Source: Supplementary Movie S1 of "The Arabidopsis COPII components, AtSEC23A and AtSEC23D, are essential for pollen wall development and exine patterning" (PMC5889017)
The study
SEC23 is a component of the COPII coat, which forms vesicles that carry newly made proteins and lipids from the endoplasmic reticulum (ER) to the Golgi. Arabidopsis has seven SEC23 homologs. The authors study mutants of two of them, mainly in pollen and anthers, and also examine where the two proteins are located inside cells.

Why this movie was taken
It is part of the localization work. Leaf epidermal cells of Nicotiana benthamiana transiently express, after Agrobacterium infiltration, two Arabidopsis proteins from one construct, both under the nos promoter: AtSEC23A-G3GFP (green, a bright GFP variant) and AtSEC24A-TagRFP (red, used as a marker of ER exit sites). Yellow or orange means both signals overlap. Single merged panel, time-lapse confocal imaging, 20 frames; the frame interval is not stated. The bar in the frames is labelled 10 µm (the supplement's caption says 25 µm).

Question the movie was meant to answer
Where is AtSEC23A in the cell relative to the ER exit site marker, and how do the two signals behave over time?

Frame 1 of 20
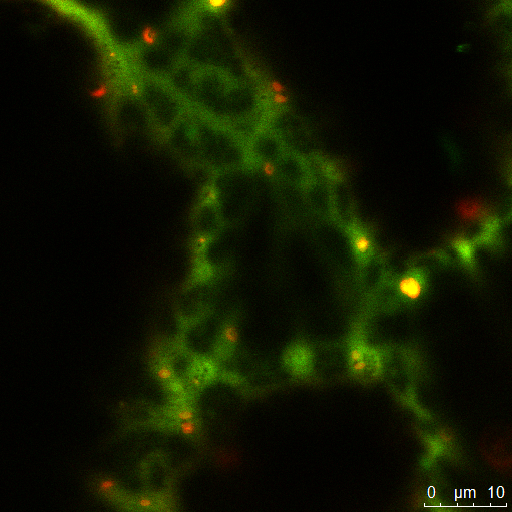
These leaf epidermal cells are making two partners of the COPII inner coat. In the known cycle, Sar1-GTP on the ER membrane recruits SEC23–SEC24 dimers from the cytosol; SEC24 selects cargo, SEC23 stimulates GTP hydrolysis by Sar1, and SEC13–SEC31 completes the coat before the subunits return to the cytosol. In other plant epidermal cells, many ER exit sites travel with Golgi stacks (PMC7322076). The movie asks whether AtSEC23A joins the AtSEC24A-marked sites and stays with them as they move.

At the start, AtSEC23A is mostly spread through the cytoplasm, which forms a thin layer and strands around dark spaces, the largest probably vacuole. This fits a large soluble pool, although ER-bound protein cannot be excluded without an ER marker. AtSEC24A is concentrated in scattered bodies, mostly about 1–2 µm across. Two near the strand junction, the larger about 2.5 µm wide, are strongly enriched in both proteins. Most smaller ones carry only a modest AtSEC23A excess over nearby cytoplasm, and one at the edge of the upper strand almost none. One curved, hollow body resembles the 1.5 µm rings that exit sites form around Golgi stacks (PMC7322076).

The close pairs have equal, roughly half-scale brightness. Each is probably one moving body caught twice by a frame that averages two scans, not two paired sites. The largest bodies could be clustered exit sites or expression aggregates, and the blurred AtSEC24A-channel patches may be plastid autofluorescence or defocused bodies.

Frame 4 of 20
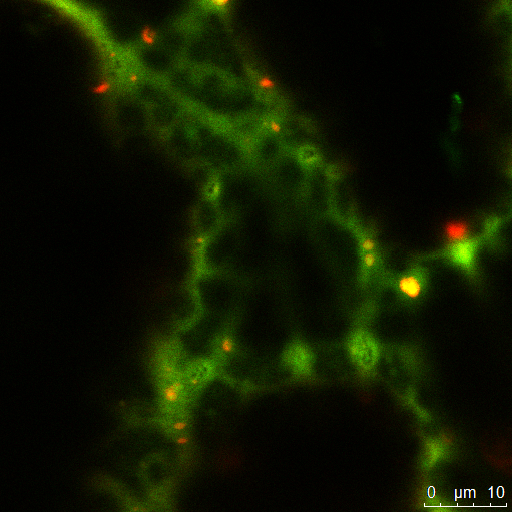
The exit sites move independently within a cytoplasm that is itself being reshaped, as expected if actin and myosin carry them, although actin is not labelled here. Some AtSEC24A bodies shift by a few micrometres, while the two at the edge of the upper strand barely move and the large double-labelled body stays put. The pair in the lower right cytoplasm becomes one brighter body, then fades from view, probably by leaving the focal plane rather than by coat disassembly.

The smaller double-labelled body sets off along its strand. It first looks stretched, then appears as two images about 2 µm apart, each as large as the original but with about half its AtSEC24A and AtSEC23A excess. One body that moved between the two averaged scans explains this better than division, separation of two sites or coat loss. Both images carry AtSEC23A and AtSEC24A, so the partners travel together.

Most AtSEC23A remains diffuse, and some surrounds small dark-centred bodies, probably as cytoplasm around unlabelled organelles. AtSEC23A-rich cytoplasm gathers into a brighter node on the right-hand strand, where an AtSEC23A-poor patch sharpens into a bright body as it nears the node, probably by coming into focus. It could still be a plastid.

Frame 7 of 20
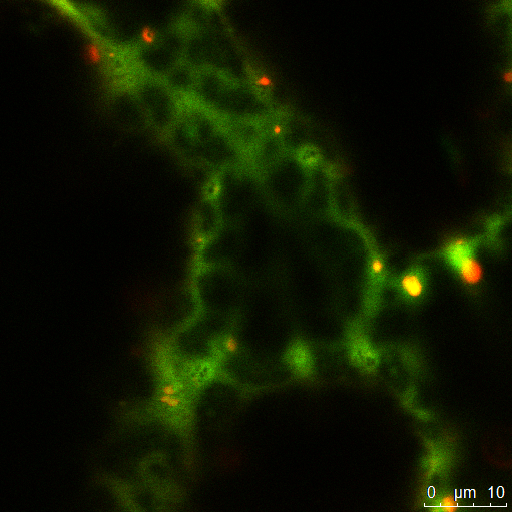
The exit sites keep moving in short runs, and the two coat proteins stay together through them. The smaller double-labelled body is a single compact body again, back at full brightness, and has slowed after moving roughly 2–3 µm along the strand. It still carries AtSEC23A and AtSEC24A. Its earlier double image therefore fits one body in transit; a meeting of two sites is not needed. Nearby, the largest double-labelled body barely moves, perhaps because it is tethered or an aggregate.

The large AtSEC23A-poor body crosses the AtSEC23A-rich node and ends on the other side, about 5 µm away. Midway it is recorded at more than one position, at the near edge and within the node, so the crossing happened fast enough to fall largely within a single frame. Its overlap with AtSEC23A mostly disappears afterwards, so it probably reflects stacked structures rather than coat recruitment. Its mobility does not exclude a plastid. Another body slides about 4 µm along the upper strand while its neighbours stay nearly still, so transport is local and intermittent, as expected for actin–myosin movement. Diffuse AtSEC23A outside the node shows no clear change.

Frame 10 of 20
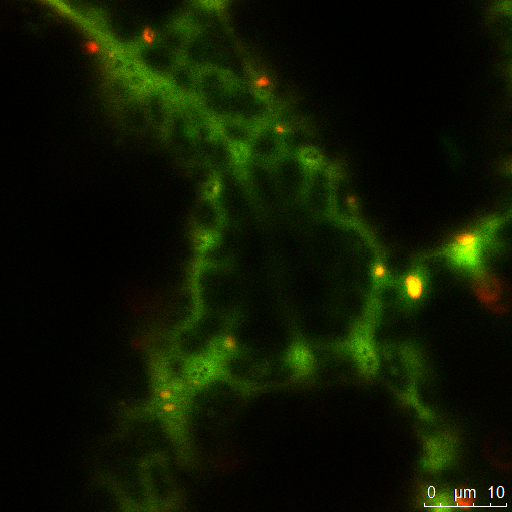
AtSEC24A-marked bodies keep crossing the AtSEC23A-rich cytoplasm, which changes shape around them. At the bright cytoplasmic node, the large AtSEC23A-poor body slips away and fades into a dim ring nearly 4 µm across, wider than the body itself. A bright body leaving the focal plane can spread in this way, so the ring is poor evidence for a plastid or for a hollow structure. Its departure should not be read as coat disassembly.

On the node's opposite side, a smaller AtSEC24A body arrives with little AtSEC23A, then overlaps the node as it broadens. No distinct AtSEC23A spot appears there, so stacking is likelier than new recruitment, although the node's AtSEC23A signal reaches the top of the recorded range and could hide a modest one. In the lower left cytoplasm, overlapping AtSEC24A images give way to two of equal size and about half brightness, roughly 1.5 µm apart. This is more simply one body moving along the strand, caught twice, than two bodies in contact.

The two strongly double-labelled bodies by the right strand keep both partners and barely move. Such stable overlap fits a shared site, but cannot show whether individual coat subunits exchange.

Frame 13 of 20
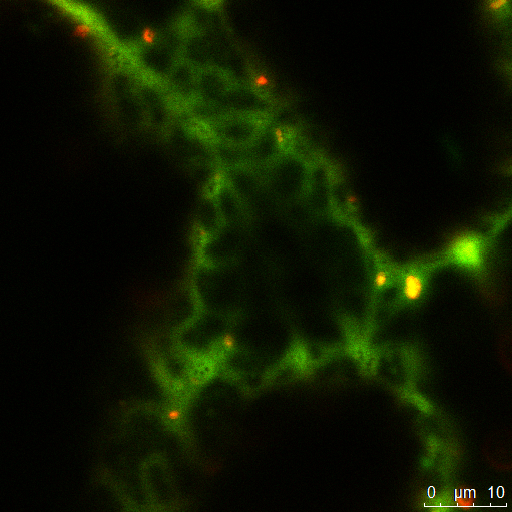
The cytoplasm and its exit sites keep moving, and the two coat signals part where they only overlapped by position. At the right-hand node, the AtSEC24A body passes through: it lies within the node, then at its far edge with a dim patch beyond, and then only a faint trace remains outside. The node stays rich in AtSEC23A, which supports the earlier reading of stacking. The AtSEC23A there is probably thick cytoplasm or a separate accumulation, not coat held by that body.

By contrast, the two strongly double-labelled bodies keep both proteins. The smaller shifts about 1 µm without visibly losing AtSEC23A, while the larger remains almost fixed, so their association outlasts movement.

In the lower left cytoplasm, the half-bright double image moves down the strand and ends as one body at full brightness, as expected when a single travelling body comes to rest; fusion need not be invoked. Another body passes nearby in a single frame. Along the upper right edge, one AtSEC24A body starts to move and is caught as two touching half-bright images beside an AtSEC23A-rich patch. At the upper left, a body that had rested beside the strand begins to move outward along it. Only some bodies travel, again fitting local cytoskeletal transport.

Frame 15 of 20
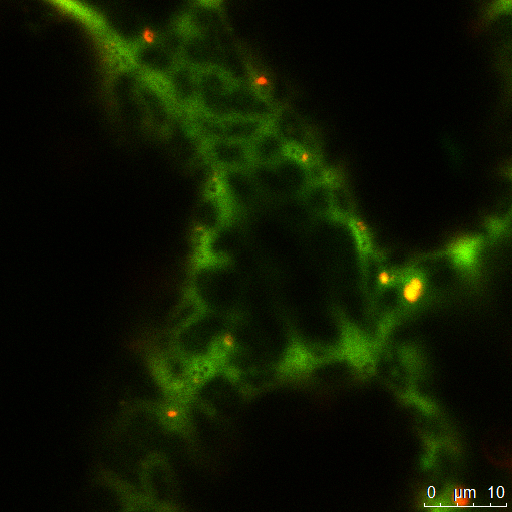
Directed transport carries two small AtSEC24A bodies along the right-hand cytoplasm in the same direction, toward the strand junction, while others in the same cell stay put. The leading-edge brightness tells the story: the upper body, caught twice midway at half brightness and about 1 µm apart, ends as one full-brightness body after about 4 µm. The second barely moves at first, then jumps about 3 µm and is itself caught as two faint images. AtSEC23A-rich cytoplasm with small dark-centred organelles shifts with the upper body, so streaming along shared actin tracks is likely. AtSEC23A is at most modestly raised at these bodies, and travelling together with surrounding cytoplasm is not evidence of binding.

At the junction, the two strongly double-labelled bodies keep both proteins as the nearby strands rearrange. The larger one tilts and looks two-lobed, which modestly favours clustered sites over a single compact aggregate, though an irregular aggregate could look the same. The AtSEC24A body at the upper left runs about 3 µm outward along the strand and leaves the field. The one at the far upper right disappears from its strand, by moving away or leaving focus; coat loss cannot be excluded.

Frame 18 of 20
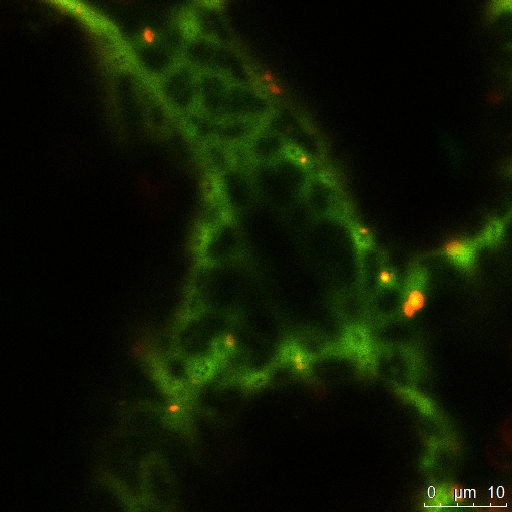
The large double-labelled body at the strand junction leaves its long-held position and loses part of its AtSEC23A signal. It shifts by about 1.5 µm, and as it does so its AtSEC23A falls by about a third. AtSEC23A remains concentrated in the upper of two touching lobes, while both lobes stay at the top of the recorded AtSEC24A range. Because AtSEC24A is clipped there, the ratio of the two proteins is not known. Coat loss, rotation, a change of depth or thinner surrounding cytoplasm could each explain the fall. The lobes fit neighbouring sites of different composition, though a lumpy aggregate is not excluded. The smaller double-labelled body hardly moves and keeps both proteins, so the loss is not general.

At the lower cytoplasmic node, one half-bright AtSEC24A image appears, then two touching ones, over a raised AtSEC23A background; one arriving body caught in motion is likely, but local coat assembly is possible. An AtSEC24A body also appears, within one frame, at the edge of the right-hand AtSEC23A-rich node. On the upper right edge, a body that had stayed still gives way to two half-bright images about 2 µm apart, which suggests that it has begun to travel rather than divided.

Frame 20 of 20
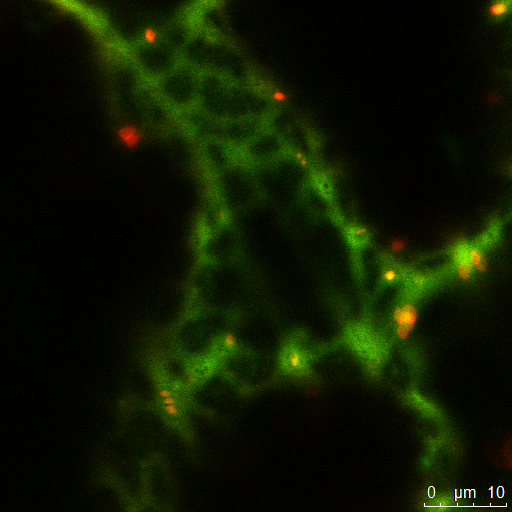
Transport quickens around the junction, where the right-hand strand thickens with AtSEC23A-rich cytoplasm and organelles move through it. Two discs about 2 µm across appear in the strand, about 3.5 µm apart, and a frame later similar discs lie at the right-hand node. The first two are equal, flat and at half the full AtSEC24A level, so they are probably one bright body caught twice while travelling. Each coincides with a rise in AtSEC23A, which suggests another double-labelled body, but thick cytoplasm or a plastid is possible.

The large double-labelled body moves on by about 2 µm. In the last frame its paler outer lobes are at half level around a full-level core, as expected for two displaced images of one body. They do not show that it breaks up or deforms. The smaller body keeps both proteins almost in place.

In the lower left, a moving AtSEC24A body travels roughly 4 µm to join a nearly stationary one. The row of spots there probably includes double images rather than three separate sites, and AtSEC23A is only modestly raised. The upper right body comes to rest at full brightness about 3 µm along its edge, and the body at the lower node also settles into one bright spot. By the end, AtSEC23A remains mostly diffuse, with strong enrichment at few AtSEC24A bodies; coat exchange remains untested.

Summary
In the known COPII cycle, SEC23–SEC24 dimers move from the cytosol to the ER membrane, help form vesicles, then return. Consistent with a large unbound pool, AtSEC23A fills the thin cytoplasm and strands around the vacuole throughout the movie. AtSEC24A concentrates in scattered bodies. Two near the strand junction are strongly enriched in AtSEC23A, most small ones only modestly, and a few hardly at all (frame 1).

These bodies rest, then run for a few micrometres, independently of one another. Moving bodies often appear as two equal, half-bright images, so each frame is probably an average of two scans, and apparent splitting and pairing is mostly motion. The smaller double-labelled body is caught this way in frame 4, with both proteins in both images, is single by frame 5 and keeps both proteins to frame 20. Two bodies travel along the right-hand cytoplasm toward the junction (frames 13–15). Actin–myosin transport is likely, but actin is unlabelled. The largest double-labelled body stays almost fixed until about frame 15, then moves and loses about a third of its AtSEC23A signal. Other appearances and losses often probably reflect focus. Without a stated interval, speeds cannot be calculated, and distances follow the in-frame bar.

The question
The movie answers it partly. AtSEC23A is mostly diffuse in the cytoplasm but rises at most AtSEC24A-marked bodies: strongly at the two near the junction (frames 1, 7, 13), modestly at most small ones. On average the small-body rise is absent from the same places when no body is there, and bright AtSEC24A bodies with little AtSEC23A argue against much signal crossover. In the smaller junction body the signals move together, so the association is not just passing overlap. At the right-hand node, by contrast, AtSEC24A bodies cross and leave while AtSEC23A remains (frames 6–7 and 11–13), which fits stacking.

The movie cannot show whether AtSEC23A binds AtSEC24A, whether subunits exchange, or whether every marked body is an exit site. Part of the modest rise could be cytoplasm carried with each body. Clipped signal in the brightest bodies, overexpression, possible plastid autofluorescence and the single optical plane limit the reading.

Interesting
1. AtSEC24A bodies differ in AtSEC23A enrichment (frames 1, 5, 13). Some might use endogenous SEC23 proteins instead. The difference is fairly certain, its cause uncertain. Unclipped separate-channel ratios, single-label controls and co-expression with tagged AtSEC23D would test it, ideally at native levels in Arabidopsis.

2. Small AtSEC24A bodies stop and go: double images mark transit and single bright ones mark rest (frames 4–5, 10–13, 17–19). Fusion or division of sites is not needed to explain them. One hollow body (frame 1) resembles exit sites ringed around a Golgi stack (PMC7322076). Fast unaveraged volumetric imaging with Golgi and actin markers, with and without latrunculin B, would test both ideas.

3. The large double-labelled body leaves its place and loses AtSEC23A signal (frames 15–18). It could be clustered exit sites shedding or rearranging coat, an aggregate that turns, or a body changing depth. The fall is clear, its cause unknown. Photobleaching of both coat proteins at lower gain would help: rapid recovery would favour exchanging coat over an inert aggregate.

